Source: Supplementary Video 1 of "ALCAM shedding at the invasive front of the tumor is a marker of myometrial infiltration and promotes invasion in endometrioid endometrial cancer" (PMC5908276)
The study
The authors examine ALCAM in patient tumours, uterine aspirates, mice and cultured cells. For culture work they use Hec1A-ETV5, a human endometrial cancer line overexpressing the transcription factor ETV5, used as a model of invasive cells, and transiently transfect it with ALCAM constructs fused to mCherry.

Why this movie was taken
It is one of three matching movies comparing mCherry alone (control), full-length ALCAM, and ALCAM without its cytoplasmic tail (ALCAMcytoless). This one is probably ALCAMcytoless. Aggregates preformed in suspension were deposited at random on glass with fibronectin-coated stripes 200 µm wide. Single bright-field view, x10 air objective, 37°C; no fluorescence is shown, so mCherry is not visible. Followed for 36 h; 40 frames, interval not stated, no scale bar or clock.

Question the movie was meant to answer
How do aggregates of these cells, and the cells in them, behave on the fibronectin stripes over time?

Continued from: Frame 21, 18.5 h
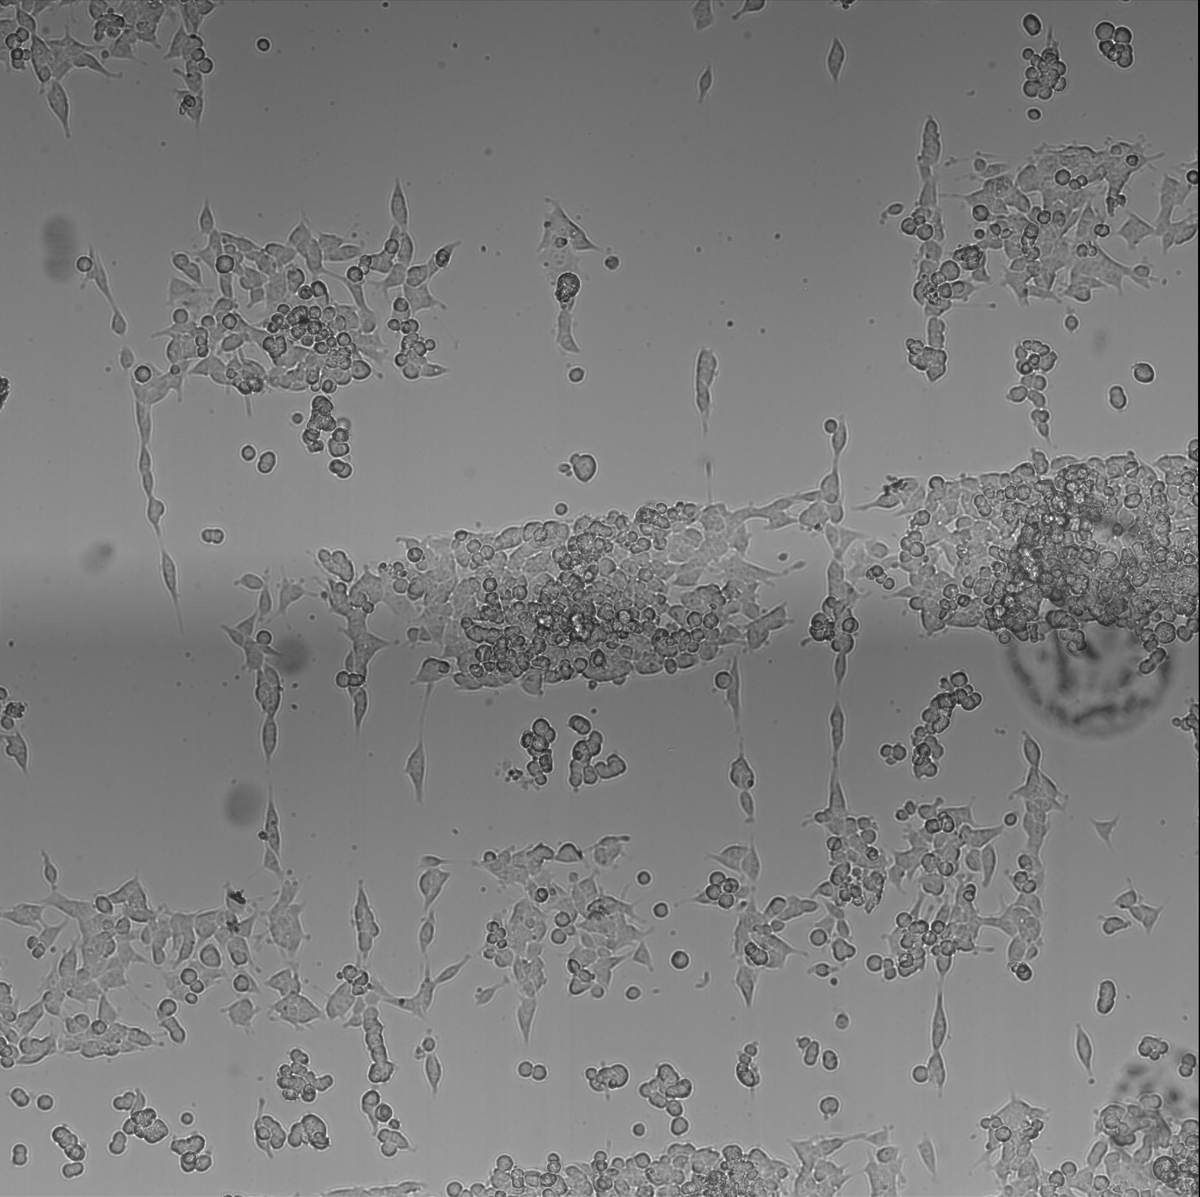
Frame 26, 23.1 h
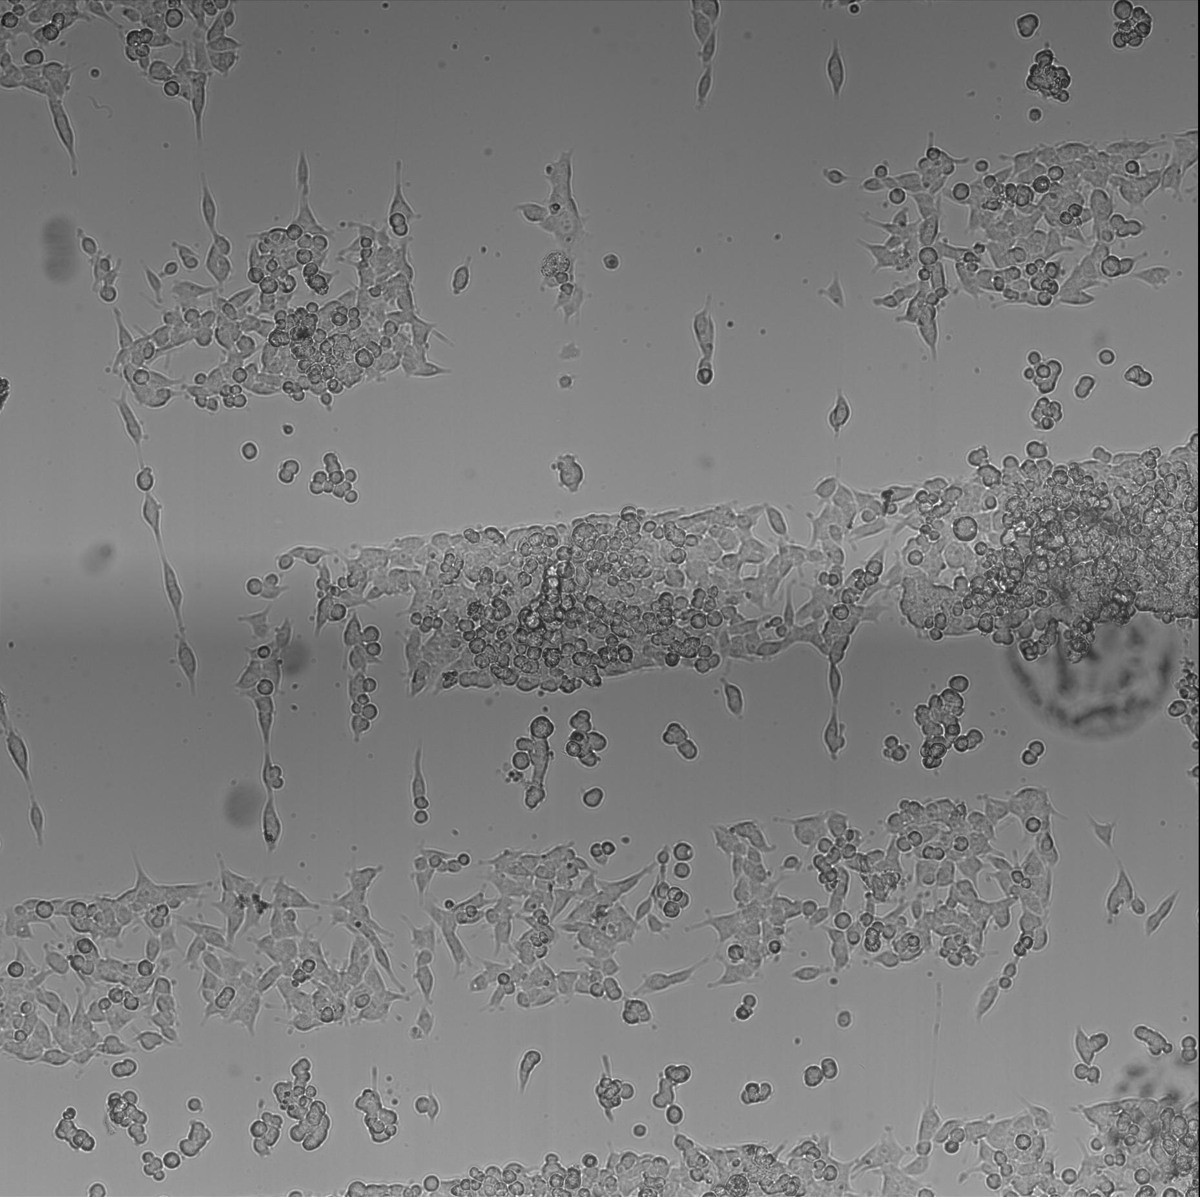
The stripes now act as sinks: cells that reach them stay and reconnect, while the tracks between them are used only in passing. Spread cells from the central band and the large right-hand aggregate fill the space between them, and by about 22 h loose contacts join the two. This fits integrin-driven spreading followed by renewed cell-cell adhesion; division may add cells but cannot be resolved here.

The end-to-end bridge I described below this junction parts by 20.3 h. Its lower cells draw into the band beneath, leaving a short strand hanging from above. On the neighbouring track, elongated cells travel down the gap and have joined the lower band by 23.1 h. Cells probably move toward stronger grip. The lower band becomes more continuous, and the upper-right chain is absorbed into its straight-edged sheet.

Cohesion still persists: clusters in the gaps stay rounded, the left aggregate keeps its dense core, and its long left-hand chain endures.

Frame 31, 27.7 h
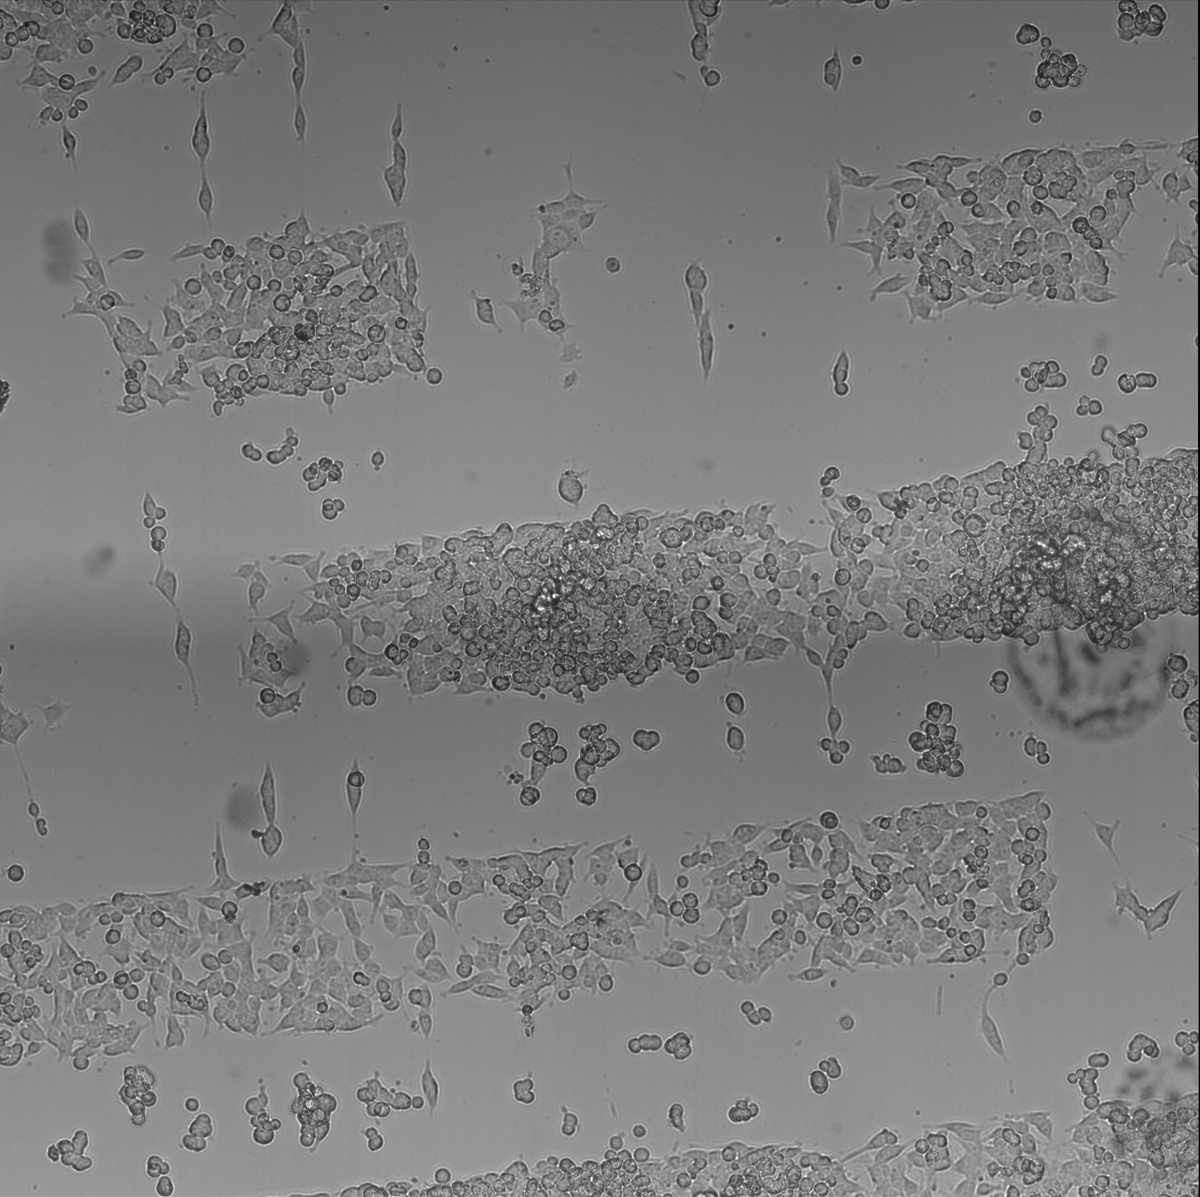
The cells are now reassembling into sheets on the stripes. The separate groups in the lower band grow together until the band is almost continuous, with a straighter upper edge; the open area within it falls from about 17 to 7%. Cells also fill most of the loose junction between the central and right-hand aggregates. As the left aggregate's core lowers further, its cells form a near-rectangular patch. Continued spreading, intercalation of rounded cells and probably some division would together close such pores. New cell-cell contacts evidently form once the cells have good grip.

Where the bands are already full, cells begin to pile up again. From about 25 h bright, refractile cells reappear over the thinned central mound and increase over the right-hand one, probably because cells accumulate faster than the stripe gives them room.

The tracks still strip cells away. The left-hand chain that I said endures parts from the left aggregate by about 25.8 h. The strand at the central band's left end also breaks: some cells gather at the band, while others remain in the gap. Above the left aggregate, a leader detaches by about 24.9 h, and a short string of cells later occupies its track.

Most gap clusters stay rounded, further supporting ligand-limited spreading. ALCAM's contribution remains untestable from this movie alone.

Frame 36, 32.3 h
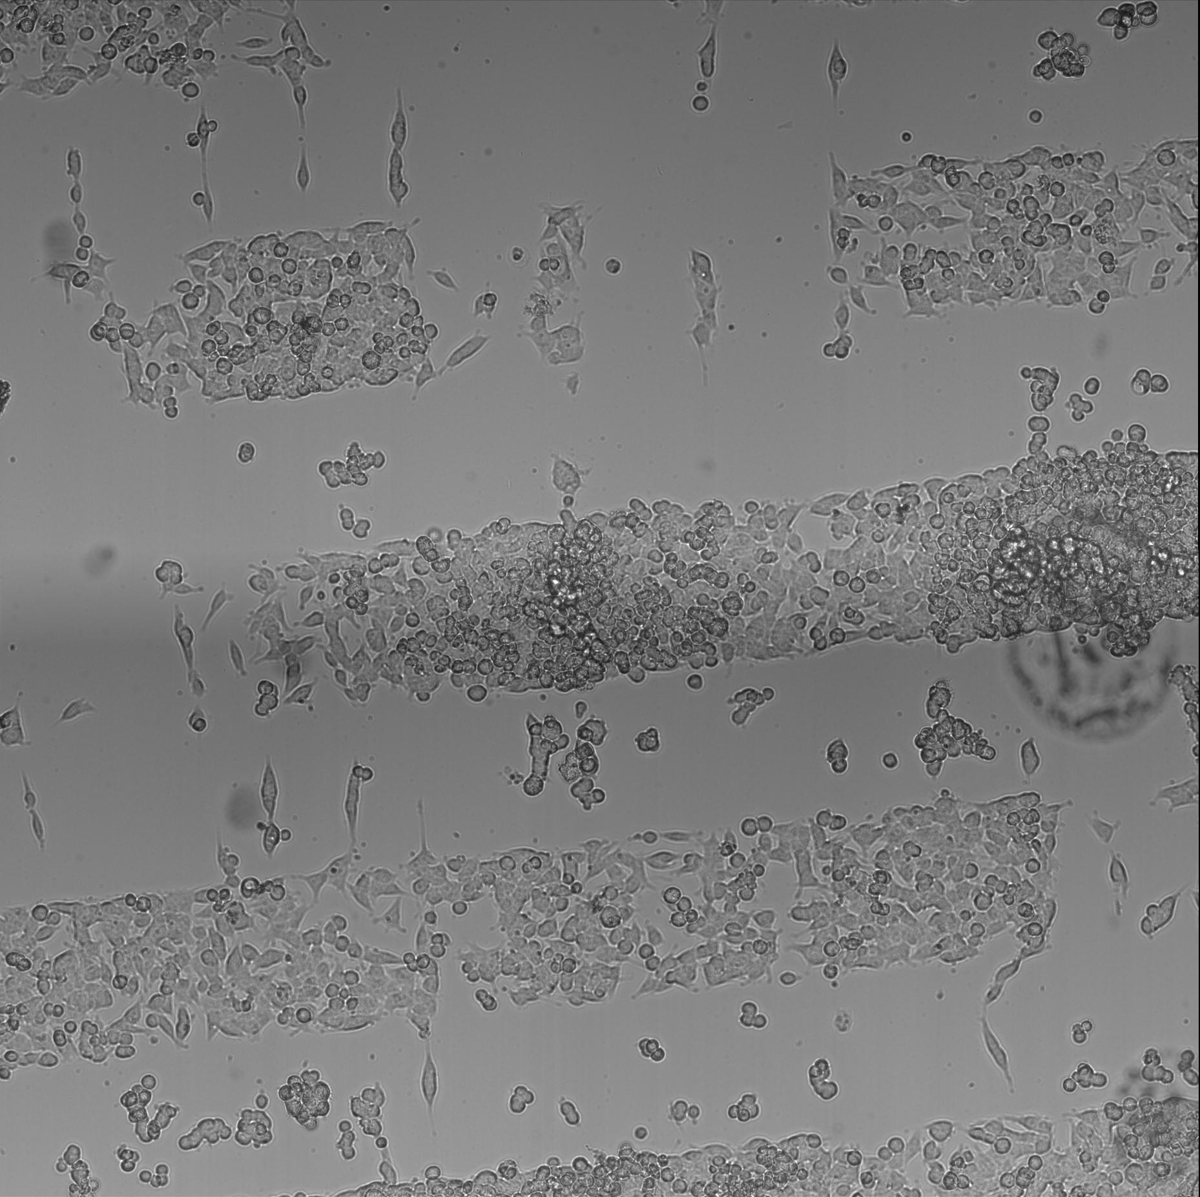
The central and right-hand aggregates now hold together as one sheet, because cells with firm grip keep spreading and making new contacts. The strand hanging below their junction is lost by 29.5 h: most of its cells appear to draw into the band, while rounded cells remain in the gap. The junction opens slightly as this happens, then fills by 32.3 h, and its lower margin becomes nearly straight as flat cells line the probable stripe border. Pulling into the band probably reflects stronger integrin traction there, with cell-cell contacts hauling some followers along. The bright mounds over both aggregates keep enlarging, so the crowded parts of the sheet thicken while its thin parts close.

The lower band closes only slowly: its remaining pores keep changing shape and position, so its cells are still rearranging. Nor are the stripes perfect sinks, since elongated cells leave this band's right-hand corner in single file. Beside the upper-right patch, cells line up along a track and form a short chain below it.

Most gap clusters remain rounded and cohesive, again consistent with scarce ligand rather than failed adhesion between cells.

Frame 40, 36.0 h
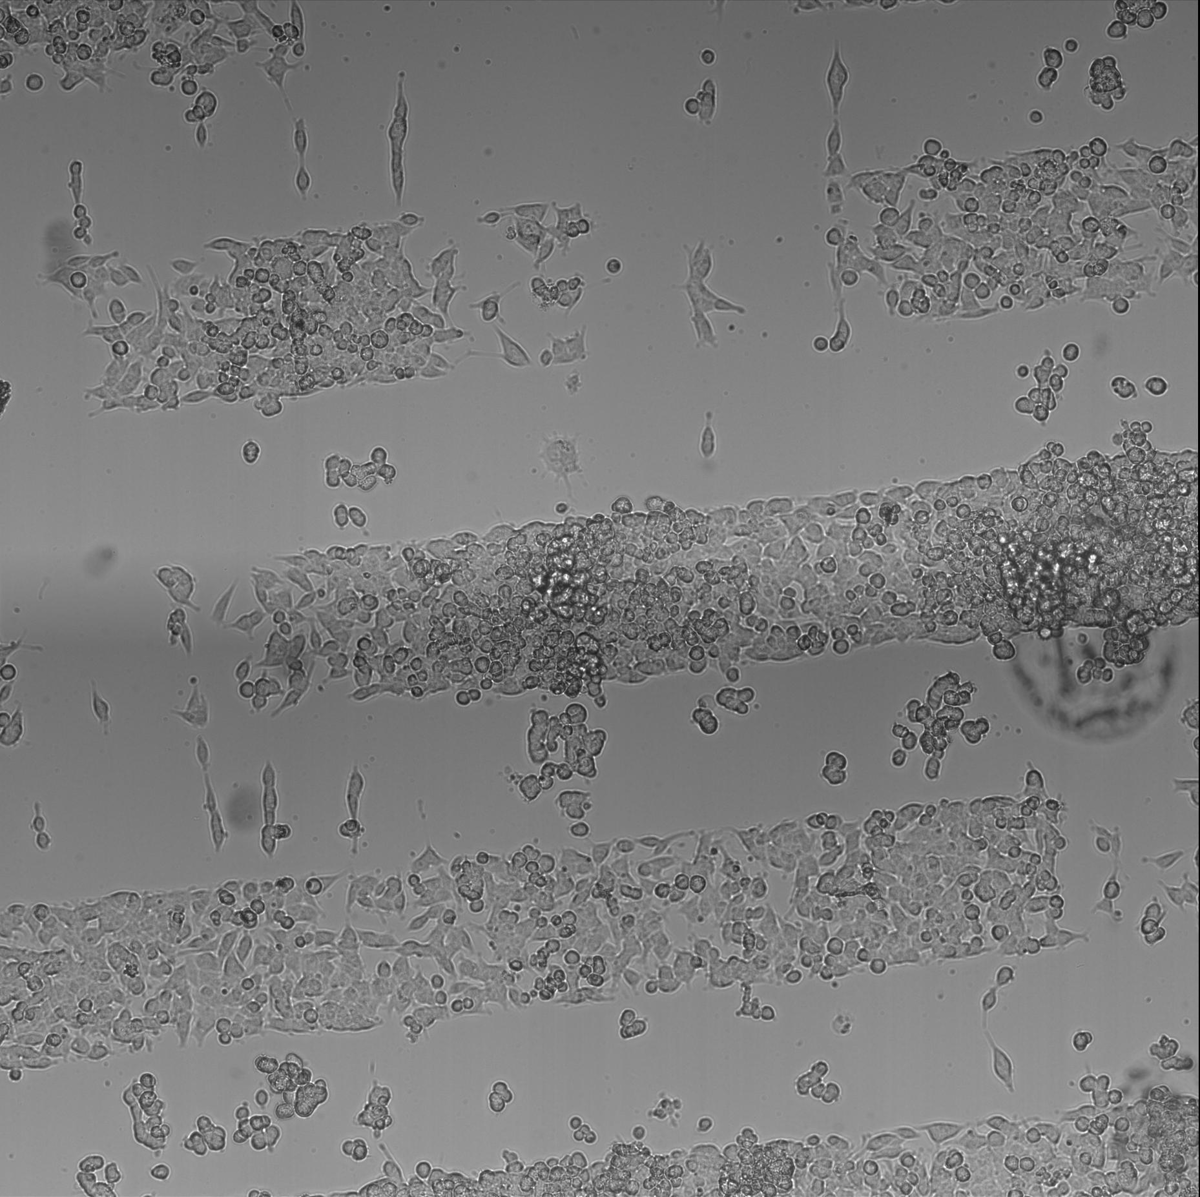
The system ends as cohesive sheets on the probable stripes, with detachable chains beside them. Spread cells close the last sizeable pores between the central and right-hand aggregates, and the lower band's pores shrink to about 2% of its area. The bright mounds over both aggregates stay large, so some cells are probably stacked on their neighbours without reaching the substrate. Because the central mound had earlier thinned, this stacking looks like renewed crowding rather than a remnant that never spread.

Cells on the tracks keep exchanging partners. The chain leaving the lower band's right-hand corner thins to fine links at 33.2 h, and by 34.2 h its leader has lost contact with the two followers. By 36 h a thin process joins leader and followers again, while the followers have now parted from the band. Beside the upper-right patch, elongated cells line up beneath a formerly solitary leader. Between the left and upper-right patches, cells previously aligned along tracks branch sideways, which fits fibronectin beneath them, since that spot lies in line with both patches.

Gap clusters stay rounded, but two below the central band merge, so they remain adhesive. Overall, cells detach and rejoin according to local grip; ALCAM's role needs the control and full-length movies.

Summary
Human endometrial cancer cells here balance cell-cell adhesion against integrin grip on fibronectin, and local ligand probably decides which prevails. At 0 h most aggregates are compact mounds of rounded cells, with protrusions already at some margins. The two central aggregates join within the first hour. By 5.5 h the aggregates have opened: flat cells spread at the edges, leaders pull strands of rounded followers, and many links snap.

From about 13.8 h cells sort into tilted bands, probably the fibronectin stripes, while clusters between them stay rounded. Bands and gaps are about equally wide. Elongated cells cross the gaps in single file along lines at roughly right angles to the bands, repeatedly breaking and re-forming contacts. From 18.5 to 27.7 h cells on the bands spread and reconnect, and by 32.3 h the central and right-hand aggregates form one sheet. From about 25 h bright, rounded cells pile up again over both aggregates, after the central mound had thinned, and by 36 h the sheets are nearly closed. Spreading and rearrangement explain the early change; division probably contributes later, since a rounded cell can be replaced by a touching pair within an hour, but no split is seen directly.

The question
On the probable stripes, aggregates flatten, loosen and rejoin as sheets; off them, cells stay in rounded clusters or migrate as breakable chains and single cells. Individual cells do detach (5.5 and 18.5 h), but many rejoin, so the population is neither purely cohesive nor dispersive. The movie answers the descriptive question well: 0 and 5.5 h show opening, 18.5 h sorting, and 27.7 and 36 h sheet formation. The molecular question is not answered. The construct's identity is inferred, transfected cells cannot be recognised and stripes are inferred from cell behaviour. In the companion fields, taken by file order as full-length ALCAM and mCherry alone, central aggregates of similar starting area grew about 1.6-fold and 2.5-fold by 9.2 h, against 2.9-fold here. That would fit full-length ALCAM restraining spreading and the tail-less form not doing so. It rests on one aggregate or pair per condition, and the field shown here holds more and smaller aggregates. Single cells also leave the mCherry aggregate, so detachment is not peculiar to this movie.

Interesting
1. Advancing sheets pause at the cross-tracks. The central aggregate's flanks at 5.5 h and the right ends of the left patch and lower band at 27.7 h are straight and lie along chain lines. Tracks may capture edge cells or mark a physical ridge. The companion fields show no comparable set of lines, so they probably belong to this substrate rather than to the cells. The alignment is clear; the cause is uncertain. Stain fibronectin and map the surface by atomic force microscopy.

2. Most gap clusters persist, rounded and cohesive, for many hours, and two merge late, whereas a solitary rounded cell beside them fragments at about 12 to 13 h. Cell-cell contact may protect poorly anchored cells from anoikis. This is tentative, since it rests on one death and rounded cells may be dying. Use a live caspase reporter and compare clusters with single cells, with and without cadherin or ALCAM blocking.

3. The central mound thins in the first hours, yet bright mounds re-form over the central and right-hand aggregates from about 25 h and grow until 36 h while nearby cells stay flat. Division on a stripe of fixed width, or cells hauled in by neighbours, could crowd the sheet until cells stack. I am fairly confident that stacking returns, less of its cause. Label nuclei, follow height by confocal imaging, and repeat with division blocked and with wider stripes.

